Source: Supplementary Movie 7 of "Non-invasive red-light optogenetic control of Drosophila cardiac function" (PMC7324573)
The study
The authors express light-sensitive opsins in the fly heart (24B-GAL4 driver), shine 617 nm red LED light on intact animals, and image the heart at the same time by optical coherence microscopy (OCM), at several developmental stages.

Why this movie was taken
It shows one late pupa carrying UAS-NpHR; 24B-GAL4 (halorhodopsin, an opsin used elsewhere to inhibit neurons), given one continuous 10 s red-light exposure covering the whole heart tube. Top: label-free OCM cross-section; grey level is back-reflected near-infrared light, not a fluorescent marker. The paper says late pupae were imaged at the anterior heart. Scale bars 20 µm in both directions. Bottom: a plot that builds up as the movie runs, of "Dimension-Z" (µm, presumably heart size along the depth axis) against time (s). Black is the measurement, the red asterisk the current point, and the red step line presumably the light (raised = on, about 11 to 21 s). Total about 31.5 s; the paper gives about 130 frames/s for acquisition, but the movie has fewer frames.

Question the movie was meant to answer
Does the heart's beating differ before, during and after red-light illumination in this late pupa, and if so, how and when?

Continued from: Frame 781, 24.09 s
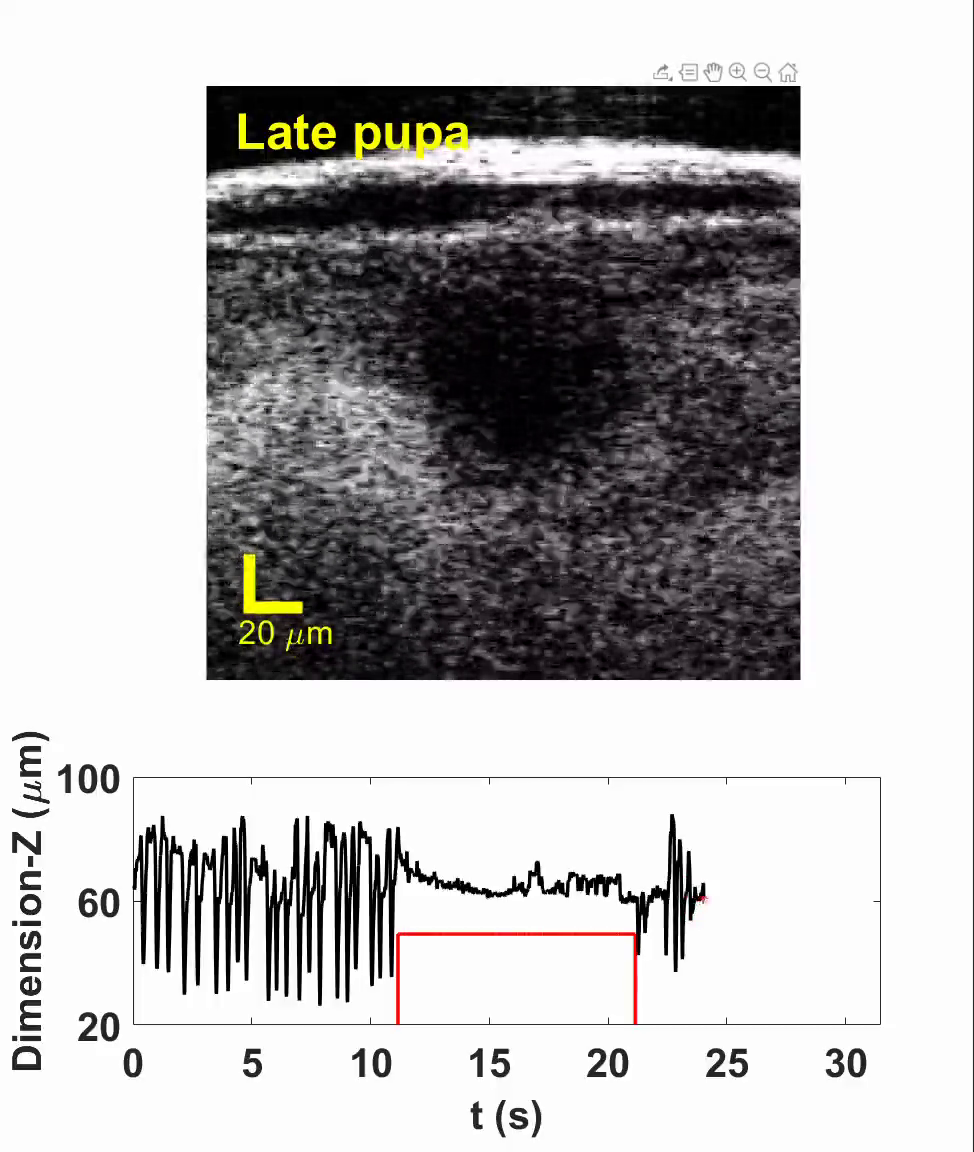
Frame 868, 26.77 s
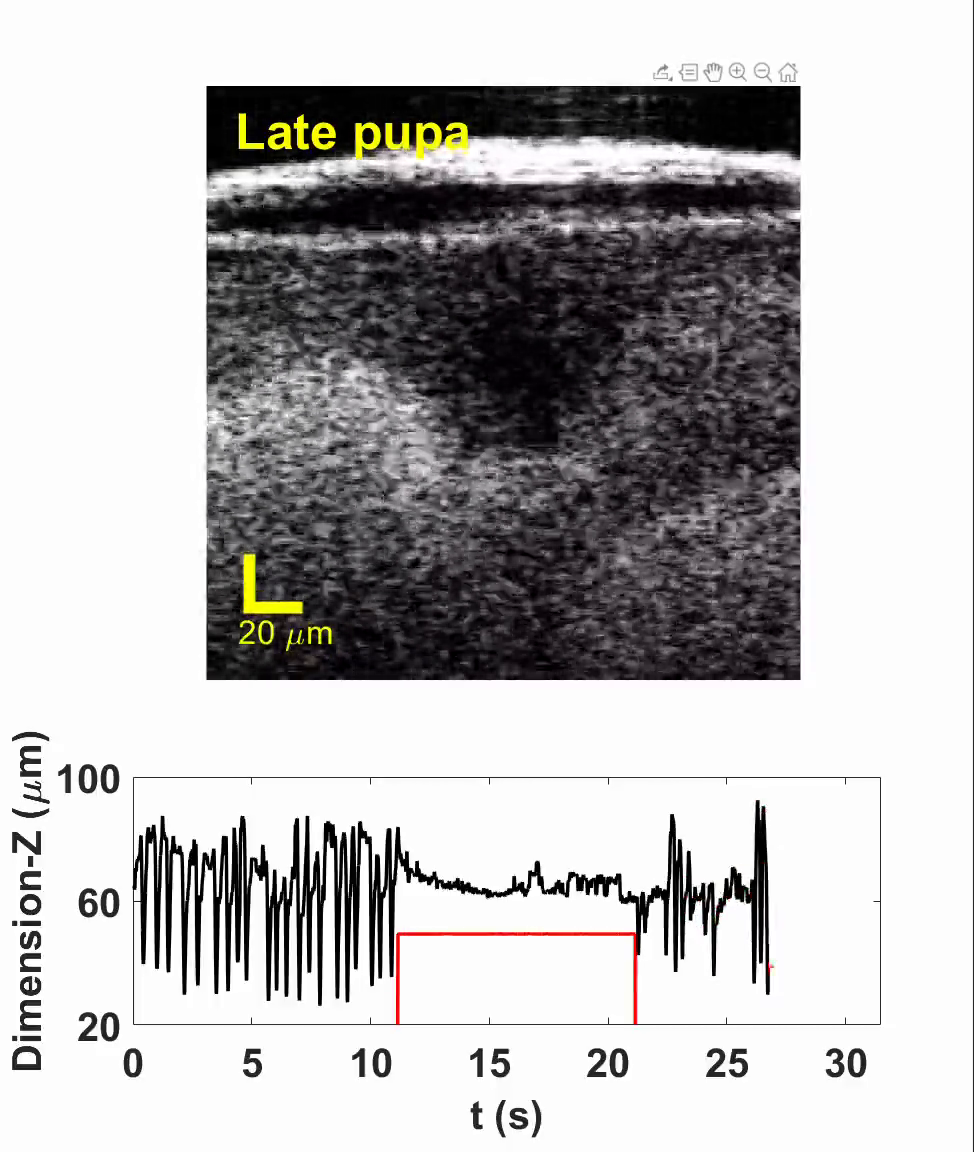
The heart has regained full-strength squeezes in quick succession but not its rhythm. A partial squeeze near 24.15 s, to about 50 µm, is followed by a full one near 24.5 s, to about 36 µm. That makes eight beats in the 3.2 s after light-off, roughly 2.2 per second, so the early recovery was not slow overall.

The chamber then reopens unusually slowly, reaching about 60 µm by 24.98 s and 65-70 µm by 25.45 s, with its cross-section still growing until about 25.7 s. It stays open until about 26.15 s, a gap of roughly 1.6 s, well beyond the 0.9 s baseline maximum, so a pacing disturbance outlasts the light.

Three beats follow only about 0.3 s apart, with troughs near 34, 40 and 30 µm. Because squeezes this deep return within a fast burst, lasting calcium depletion is unlikely; contractility has probably recovered.

This burst, 5 s after light-off, is also too late for simple rebound. Lingering chloride or calcium-activated potassium currents might make the pacemaker alternate between firing and silence. Between the first two of these beats the lumen first deepens to about 90 µm as a narrow wedge, then broadens fully before closing, so even this fast cycle refills the section.

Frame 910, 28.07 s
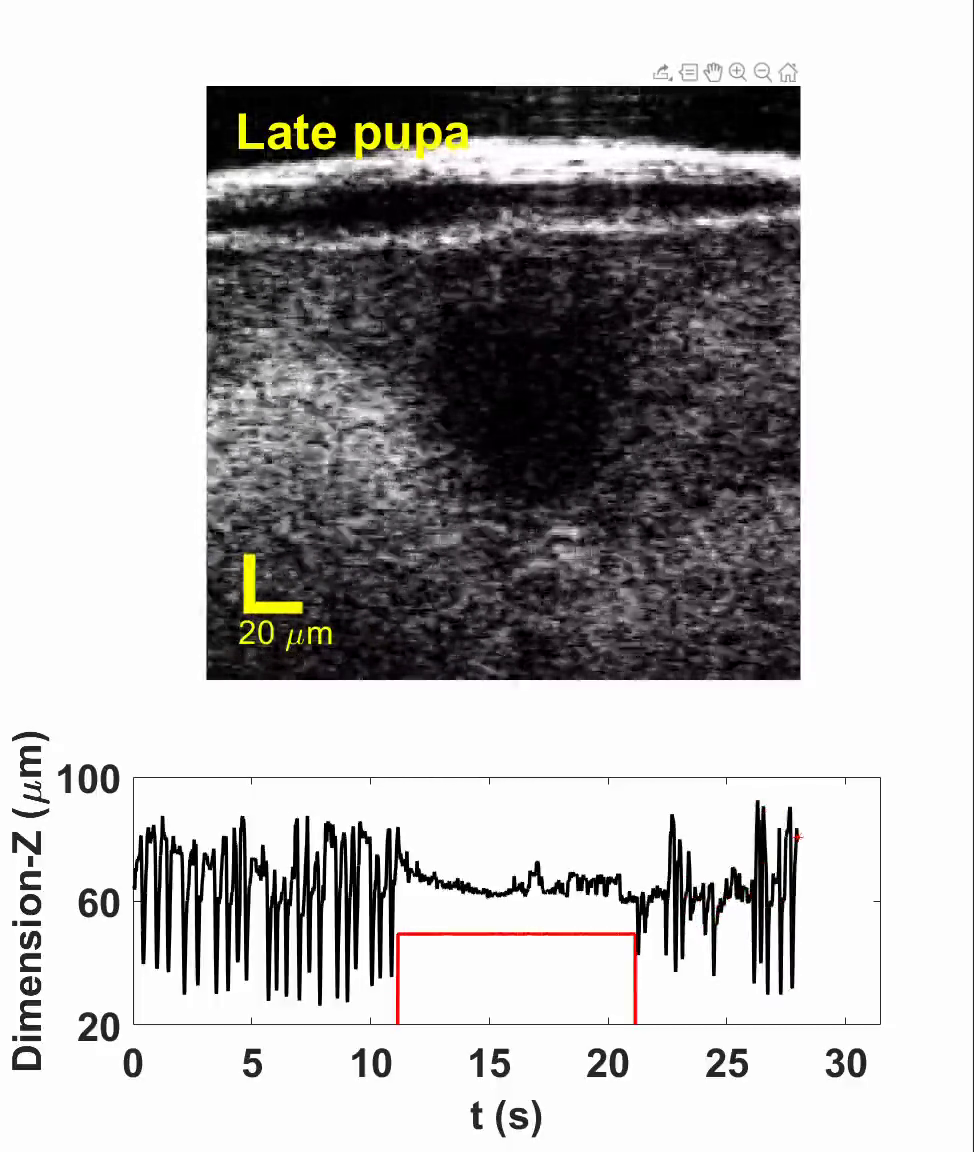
The heart now looks close to its pre-light pattern, with full squeezes, full refilling and a near-baseline pace. Instead of falling silent after the fast burst, it fires again near 27.3 and 27.8 s. These intervals of about 0.5 s, close to 2 beats per second, are longer than the burst's 0.3 s and within the unlit range. The troughs, about 30-32 µm, are as tight as most baseline ones, so calcium release and the myofibrils probably work normally again.

Relaxation has recovered too. After the 27.8 s squeeze, depth returns to about 80 µm within roughly 0.3 s, far faster than the sluggish reopening after 24.5 s. By 28.07 s the lumen is deep and broad, so hemolymph is really refilling it, unlike the narrow wedge seen partway through refilling at 27.42 s.

Pacing thus lagged light-off by 5-6 s, perhaps while cardiomyocytes cleared NpHR-loaded chloride. Two regular cycles weaken my idea of alternating firing and silence but do not exclude another pause.

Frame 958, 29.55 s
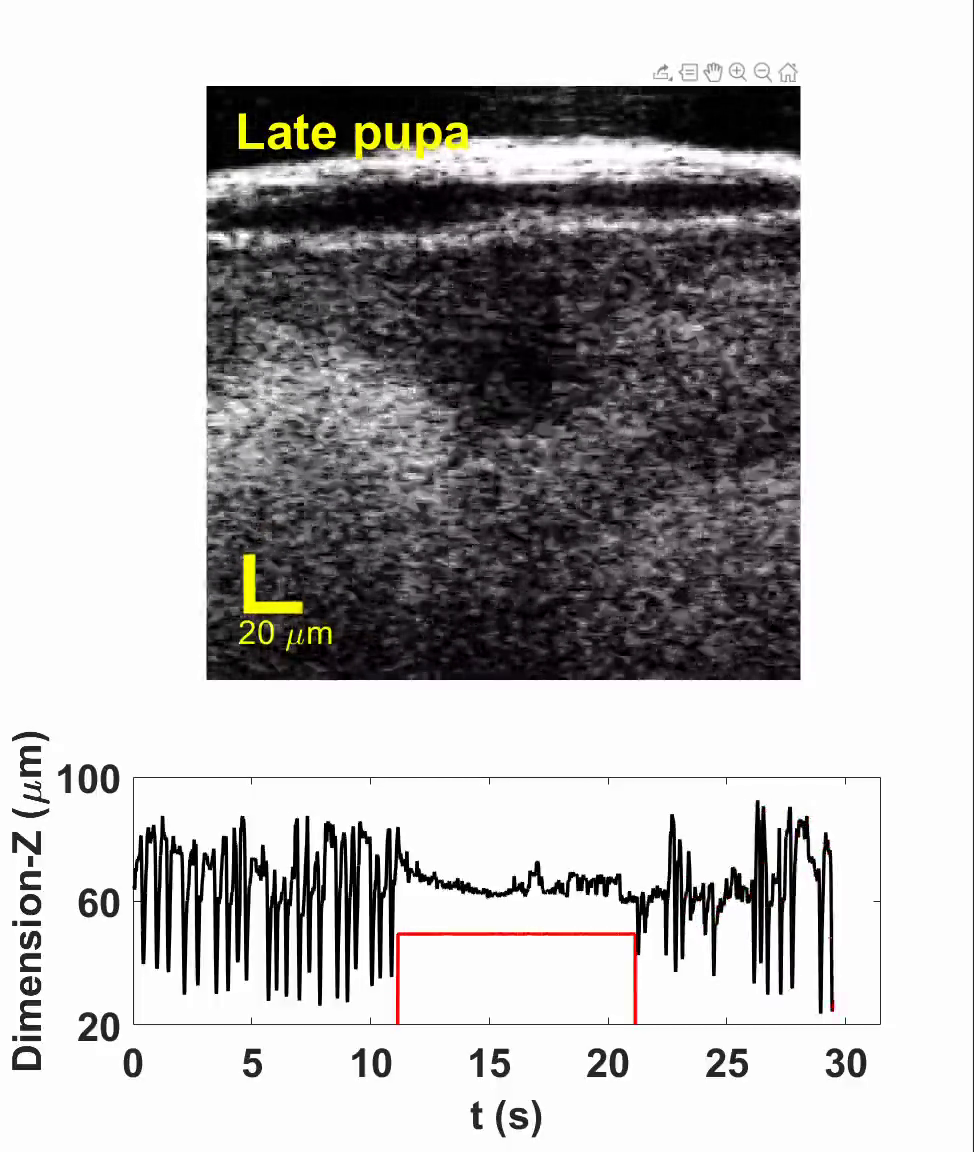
The heart squeezes at full strength, but its pacemaker is still uneven, so my claim that pacing had recovered within 5-6 s of light-off was premature. After the 27.8 s beat the chamber stays open until a squeeze near 29.0 s. This gap of about 1.2 s exceeds the 0.9 s baseline maximum, though it is shorter than the earlier 1.6 s pause. The next squeeze, near 29.5 s, follows after only about 0.5 s. Lingering chloride could explain the pause, but so could spontaneous variation.

Both beats take depth to about 24-25 µm, the second from about 82 µm, a shortening of roughly 70%. Calcium release and myofibril force therefore seem fully restored; the 2-3 µm beyond baseline troughs may be tracing error.

During the pause, depth settles from about 86 to 70 µm while the lumen stays broad, much like the first 0.7 s of arrest. Because this happens without light, that early sag probably reflects hemolymph redistributing in a resting tube, and needs no NpHR effect on alary muscles.

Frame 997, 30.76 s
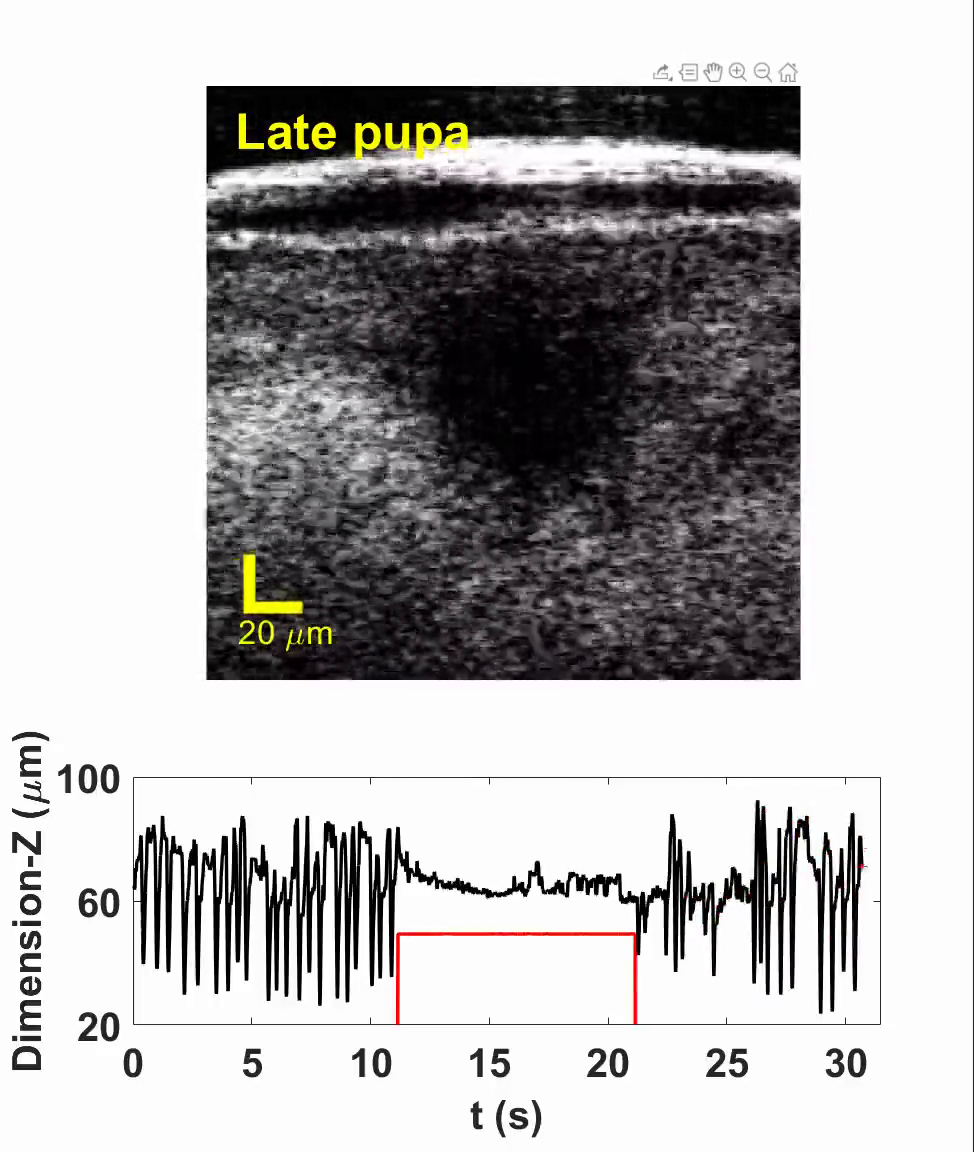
The heart has settled into a run of quick, full beats that sits within its pre-light range. Two more squeezes, near 30.0 and 30.4 s, bring the chamber to about 38 and 31 µm. With the pair before them, that makes four beats about 0.4-0.5 s apart, or roughly 2 per second. Each is followed by real refilling: by 30.76 s the wall has relaxed and the lumen is broad again at about 71 µm.

Reopening follows a consistent order. The lumen is still a narrow wedge when its depth has already recovered past 60 µm, and only then do its sides spread to full width. Contraction is different: depth and width collapse almost together, within about 0.1 s. Perhaps the ventral wall drops first as the muscle relaxes, with inflowing hemolymph then spreading the sides.

Since light-off the heart has made about 17 beats in 9.6 s, roughly 1.8 per second against 1.9 before. The average rate has therefore nearly recovered, and what differs is the spacing: bursts separated by long pauses. The arrest under light is clearly reversible, but a run this short cannot show that pacing is fully stable.

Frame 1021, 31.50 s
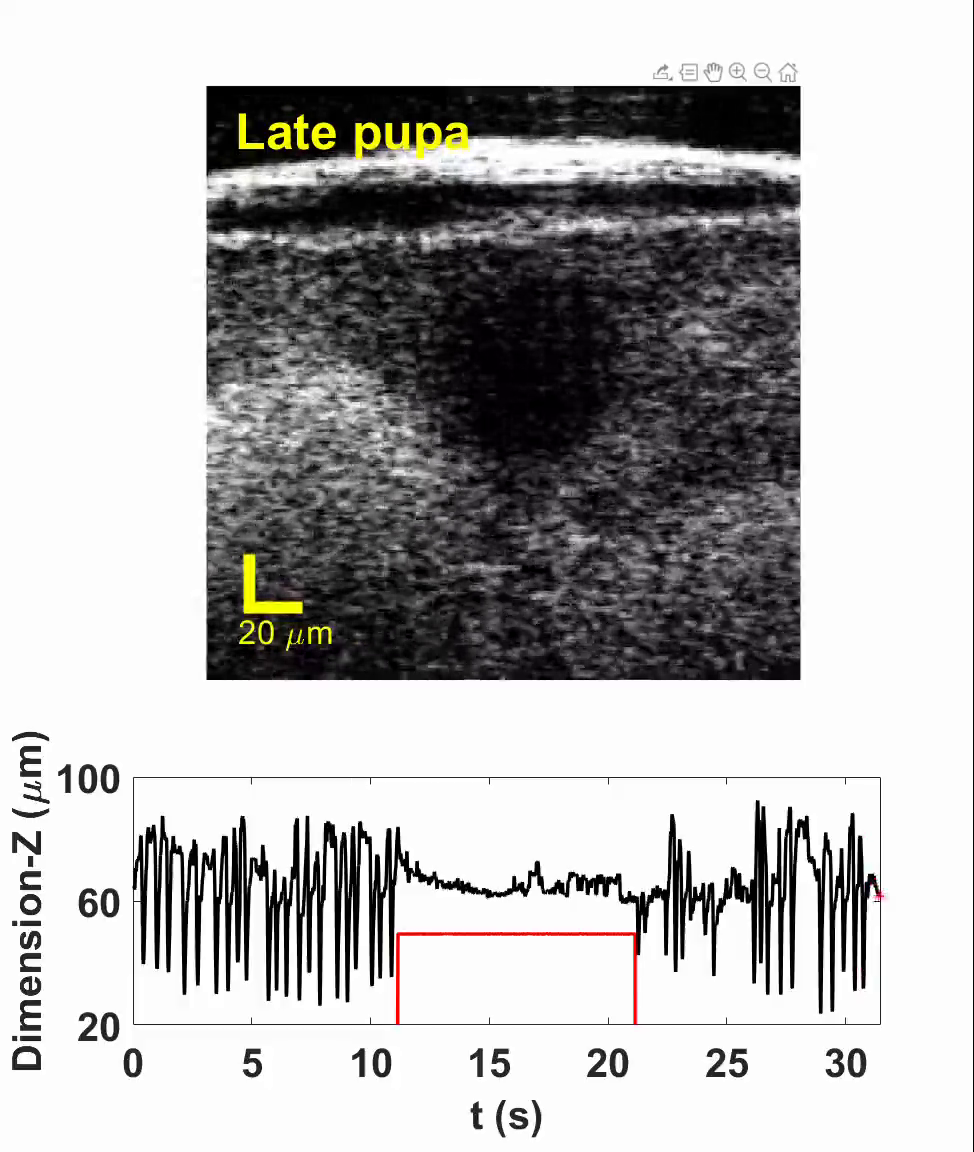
The heart makes one more full-strength squeeze, then rests open as the recording ends. The lumen collapses from 71 µm to about 32 µm near 30.8 s, with depth and width closing together, only about 0.4 s after the last beat. By 30.88 s it is already reopening: depth is back to about 55 µm and the sides have sprung apart while the floor is still high. By 31.01 s the floor has dropped, making a narrow wedge about 62 µm deep. The brief spring of the sides probably reflects elastic recoil before fuller relaxation and refilling.

The wall then relaxes and hemolymph broadens the lumen, but depth peaks at only about 68 µm by 31.25 s, below most earlier refills, and eases to 62 µm by 31.50 s. That could be the resting sag or the start of another beat.

Overall, NpHR activation coincided with complete, relaxed arrest within one expected beat. Beating resumed about 0.1 s after light-off, at first mixing full and partial squeezes; consistently deep squeezes returned within about 5 s, but pacing stayed uneven. Chloride-driven hyperpolarization of the pacemaker remains the likeliest explanation, though one animal without an opsin-free control cannot prove it.

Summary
The fly heart is a muscular tube whose own pacemaker drives calcium-triggered contractions. Each squeeze expels hemolymph, then the wall relaxes and the lumen refills. Before the light, 21 beats in about 11 s (1.9 per second, intervals 0.35-0.9 s; the authors give 1.6 Hz) took lumen depth from roughly 70-87 µm to 27-41 µm.

Red light came on at about 11.15 s, and no further squeeze occurred until it ended at about 21.15-21.2 s. The tube stopped relaxed, its depth sagging from about 84 to 62 µm by 15-16 s. It then stayed almost motionless; the plotted wavering between about 60 and 73 µm has little counterpart in the lumen. NpHR probably pumped chloride into the cardiomyocytes, holding them below threshold so no calcium release followed.

A contraction began about 0.1 s after light-off. Eight beats followed in 3.2 s, some closing the lumen as tightly as before the light and others only partial. Consistently deep squeezes (about 30-40 µm) returned from 26-27 s, and some reached 24-25 µm near 29 s. Pacing stayed uneven, with gaps of 1.6 and 1.2 s, although the average rate up to 30.8 s, about 1.8 per second, was near baseline.

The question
Yes, beating differs, and for this animal the movie answers clearly. Before light the heart beats strongly but irregularly (0-11 s, as at 5.74 s). During light it is completely arrested, with the lumen open, for about 10.3 s counted from the last unlit trough. The 11.21 s frame catches light onset, and the full trace at 24.09 s shows the silence matching the light step. Afterward beating resumes almost at once, at first with partial squeezes mixed among full ones. By 31.50 s the trace shows recovered strength and average rate but still irregular spacing.

The mechanism is answered only partly: there is no voltage recording, no opsin-free control for light or heat, and only one animal and one exposure. Other work helps: in larvae with eNpHR driven by 24B, light stopped the heart and the pump tended to hyperpolarize cardiac muscle, weakly in some preparations, while the undriven parental line was unaffected (PMC6789470).

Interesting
First, the heart contracts about 0.1 s after light-off, sooner than any baseline interval. This could be rebound excitation, from calcium channels freed of inactivation, Ih, or loaded chloride. I am fairly sure it is not chance, because the study's larval and early-pupal arrest movies also restart within 0.2 s, and a pulsed late pupa contracts after every pulse. Repeated exposures of varied length, with Ih blocked or reduced, would test the cause; comparing a proton-pump silencer would isolate chloride.

Second, tight squeezes return at once but not every time, and gaps longer than baseline persist to 29 s. Contractile machinery may be ready while pacing or conduction along the tube is still disturbed. Confidence is low to moderate, because baseline pacing also varies and pupal hearts are known to stop spontaneously at times (PMC4565115). Simultaneous calcium and chloride imaging, with longer recordings, would help.

Third, resting depth sags during arrest and stays near 60 µm in most early recovery pauses, reaching 80 µm or more again in a pause once strong beating returns. Pumping itself may keep the tube distended, through hemolymph return or pressure, and low filling would then shrink the first strokes. The larval and early-pupal arrests sag similarly, and a similar sag in an unlit pause here argues against a pure opsin effect. Confidence is moderate that the sag is real and low for its cause; imaging several heart levels, and silencing cardiomyocytes or alary muscles separately, would test it.

